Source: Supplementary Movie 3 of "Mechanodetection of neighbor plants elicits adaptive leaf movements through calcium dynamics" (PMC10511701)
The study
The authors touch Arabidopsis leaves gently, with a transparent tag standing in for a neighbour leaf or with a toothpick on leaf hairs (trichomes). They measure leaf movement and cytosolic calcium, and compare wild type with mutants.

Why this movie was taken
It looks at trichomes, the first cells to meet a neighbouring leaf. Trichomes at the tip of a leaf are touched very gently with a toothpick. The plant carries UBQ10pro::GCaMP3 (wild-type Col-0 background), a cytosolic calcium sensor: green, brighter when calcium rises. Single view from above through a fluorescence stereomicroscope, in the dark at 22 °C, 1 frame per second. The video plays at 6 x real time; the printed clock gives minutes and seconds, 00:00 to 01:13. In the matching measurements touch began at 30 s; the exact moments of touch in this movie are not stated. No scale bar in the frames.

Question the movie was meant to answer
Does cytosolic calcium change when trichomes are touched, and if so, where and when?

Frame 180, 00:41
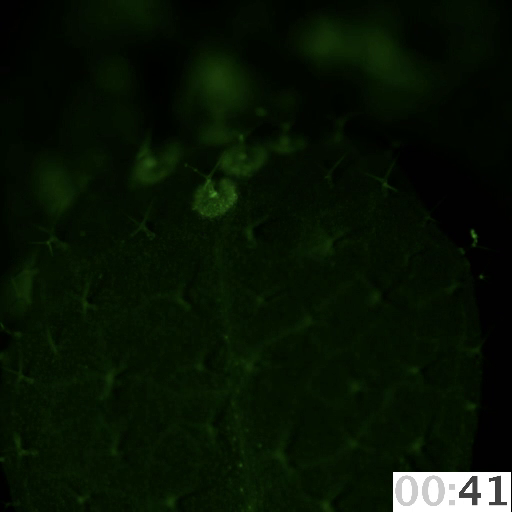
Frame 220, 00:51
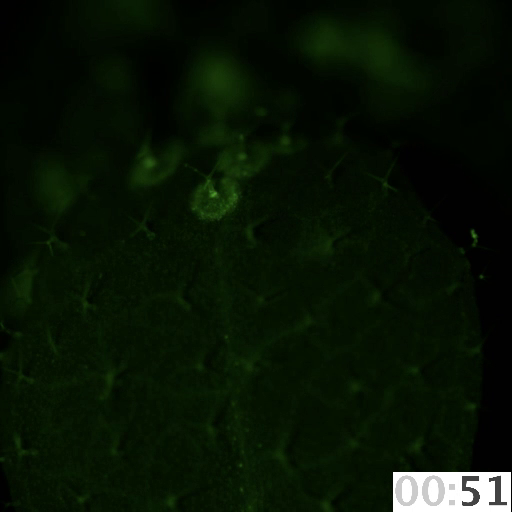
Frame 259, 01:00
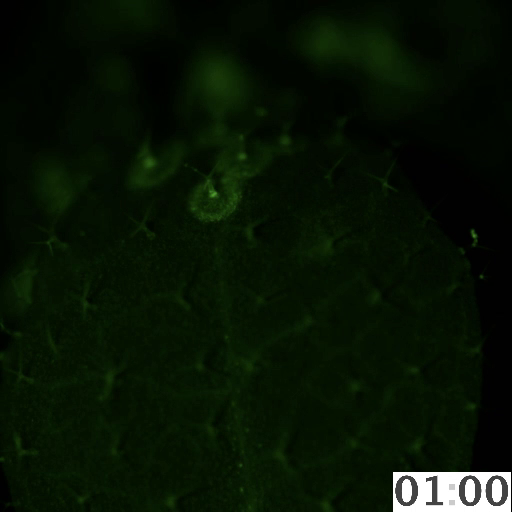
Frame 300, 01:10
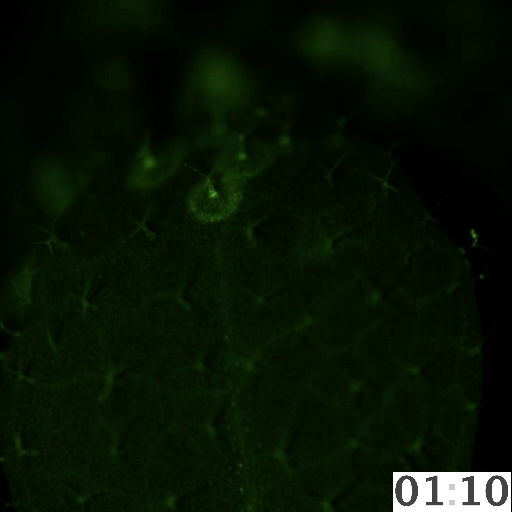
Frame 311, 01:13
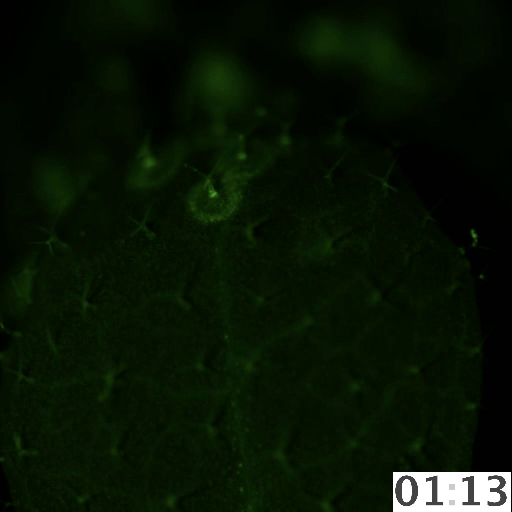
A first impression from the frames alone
A second, sustained calcium rise at trichome bases, without visible new contact. Seen: the GCaMP3 signal at the base beside the midvein falls until about 00:32, rises from about 00:33, passes its first peak by about 00:51 and stays high to 01:13. Other responding hairs gain compact bright feet, and no toothpick is in view. The leaf is nearly still, so focus is an unlikely cause. Known: flicked trichomes give a base rise followed by a concentric wave; a minute-scale second plateau is not part of the background. Inference: store release, delayed channel opening, feedback from skirt cells or lasting strain could drive it. Single-wavelength imaging leaves cytoplasm gathering at the foot as an alternative.

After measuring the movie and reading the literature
Touched leaf hairs re-brighten at their feet
After a toothpick brushes leaf hairs, the glow of a calcium sensor at the feet of the responding hairs fades and then, about 20 seconds after contact and with no tool in view, returns and stays up to the end of the movie while the upper stalks go on dimming.

First, what could not be tested. One-colour GCaMP3 cannot separate more calcium from more sensor, a stereomicroscope cannot place the signal in depth, and no other movie of the paper resolves hair feet. What follows is one leaf.

A brief touch sets off two responses at the hair foot, not one. The toothpick is gone by 14 s. Stalk and foot are then bright, and a ring of signal starts outward through the surrounding cells. In 4 of 4 strongly responding hairs the foot peaks at 18-20 s, fades until 25-31 s, then brightens again, half-way by 38-46 s, and holds to 73 s. Only the hair by the midvein passes its first peak (120 against 111); one equals it and two stay lower. A fifth, weakly responding hair does the same faintly (25 to 36). A sixth is too blurred to score.

The second rise is compact. After subtracting the trough, all four strong hairs show a bright centre; in three the inner zone dims, in the blurred left one it is flat. Foot contrast rises by 11 to 30 units, while 120 other compact objects average 0.07 with a maximum of 3.6, and that maximum is the weak hair's own foot. The leaf is still to 0.1-0.2 px then, so gain, focus and ring glow are poor explanations of the rise. The dip is less secure, since the leaf shifts 2 px during it. Two clean stalk traces show no second rise; lower-stalk regions mixed with skirt signal do rise, so separation from the stalk rests on two hairs.

I earlier used the weak hair as a negative control. That was a tracking error. It counts instead as a faint further case, and as one with no visible ring it weakens, without excluding, feedback from skirt cells.

A delayed calcium phase is the likeliest cause (about 65%). Cytoplasm gathering is the main rival; in touched Arabidopsis epidermis it takes about 2-5 minutes and heads for the contact. Mechanisms are untested.

The source paper plots a flat stalk plateau and slow skirt and whole-hair humps but no foot trace, and the text I read mentions no second rise there. Its tag figures are whole-leaf. The nearest paper opened, Matsumura 2022, reports a transient base rise before the ring. What is left as new is the foot's lasting second rise. Zhou 2017, a likely precedent, I could not read. I judge it real in this leaf, and a local case of multi-phase touch signalling.

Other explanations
1. Cytoplasm or nucleus gathering at the foot, bringing more sensor. About 20%. For: stalks dim while feet brighten; touch makes cytoplasm aggregate in Arabidopsis epidermal cells (PMC2435237). Against: there the changes take about 2-5 min and run toward the contact point; here the rise starts about 20 s after touch. Most stalk loss precedes the foot plateau. Not excluded; no test possible with one colour.
2. Calcium in a cell under the hair (innermost skirt, podium or mesophyll). About 10%. For: no axial resolution. Against: the peak stays on the pixels of the first foot signal.
3. Movement or focus. About 5%. For: the leaf relaxes 2 px during the dip; F2-F4 are blurred. Against: the rise occurs on a still leaf; 119 other compact objects change by no more than +2.8; the neighbouring skirt falls.
4. Spill-over from the ring, or display gain. Under 2%. The contrast test removes broad changes; static objects are flat.

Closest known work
Nearest: PMC8904797 (Matsumura 2022, passages opened, its figures and movies not viewed): a flicked trichome gives a rapid, transient base rise, then a concentric wave at 1.0 um/s. Same: base first, then ring. Left as new: the foot rising again, in step across several hairs, and staying up.
PMC10511701 (source, opened): same movie; plots sustained stalk and humped skirt signals, no foot trace.
PMC11638082 (commentary on Sun 2024, opened): waves need basal or skirt cells; no foot time course.
PMC2435237 (opened): touch-induced cytoplasmic aggregation, the main rival.
PMC13156700 (Torenia stigma, passages opened): touch wave; no second phase in passages read.
Zhou 2017 (oscillations near the hair base) was not found in my searches and is the likeliest precedent. Biphasic touch calcium elsewhere in plants is from memory, unchecked.

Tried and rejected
Gain change, saturation and drift: rejected. Ring spill-over: rejected. Whole-hair event: rejected where the stalk is clean (2 of 2), untestable in the others. 
Corrected: I first took the weak hair as a negative control. My first tracker had slipped off its foot; followed properly it also re-brightens, so it is not a control and I have withdrawn that argument. 
Stalk-to-foot conservation: F1 foot +1222, losses -1189, but the box mixes in skirt signal (net +53): uninformative. Fixed whole-hair regions barely show the event (1.03 to 1.18 dF/F).

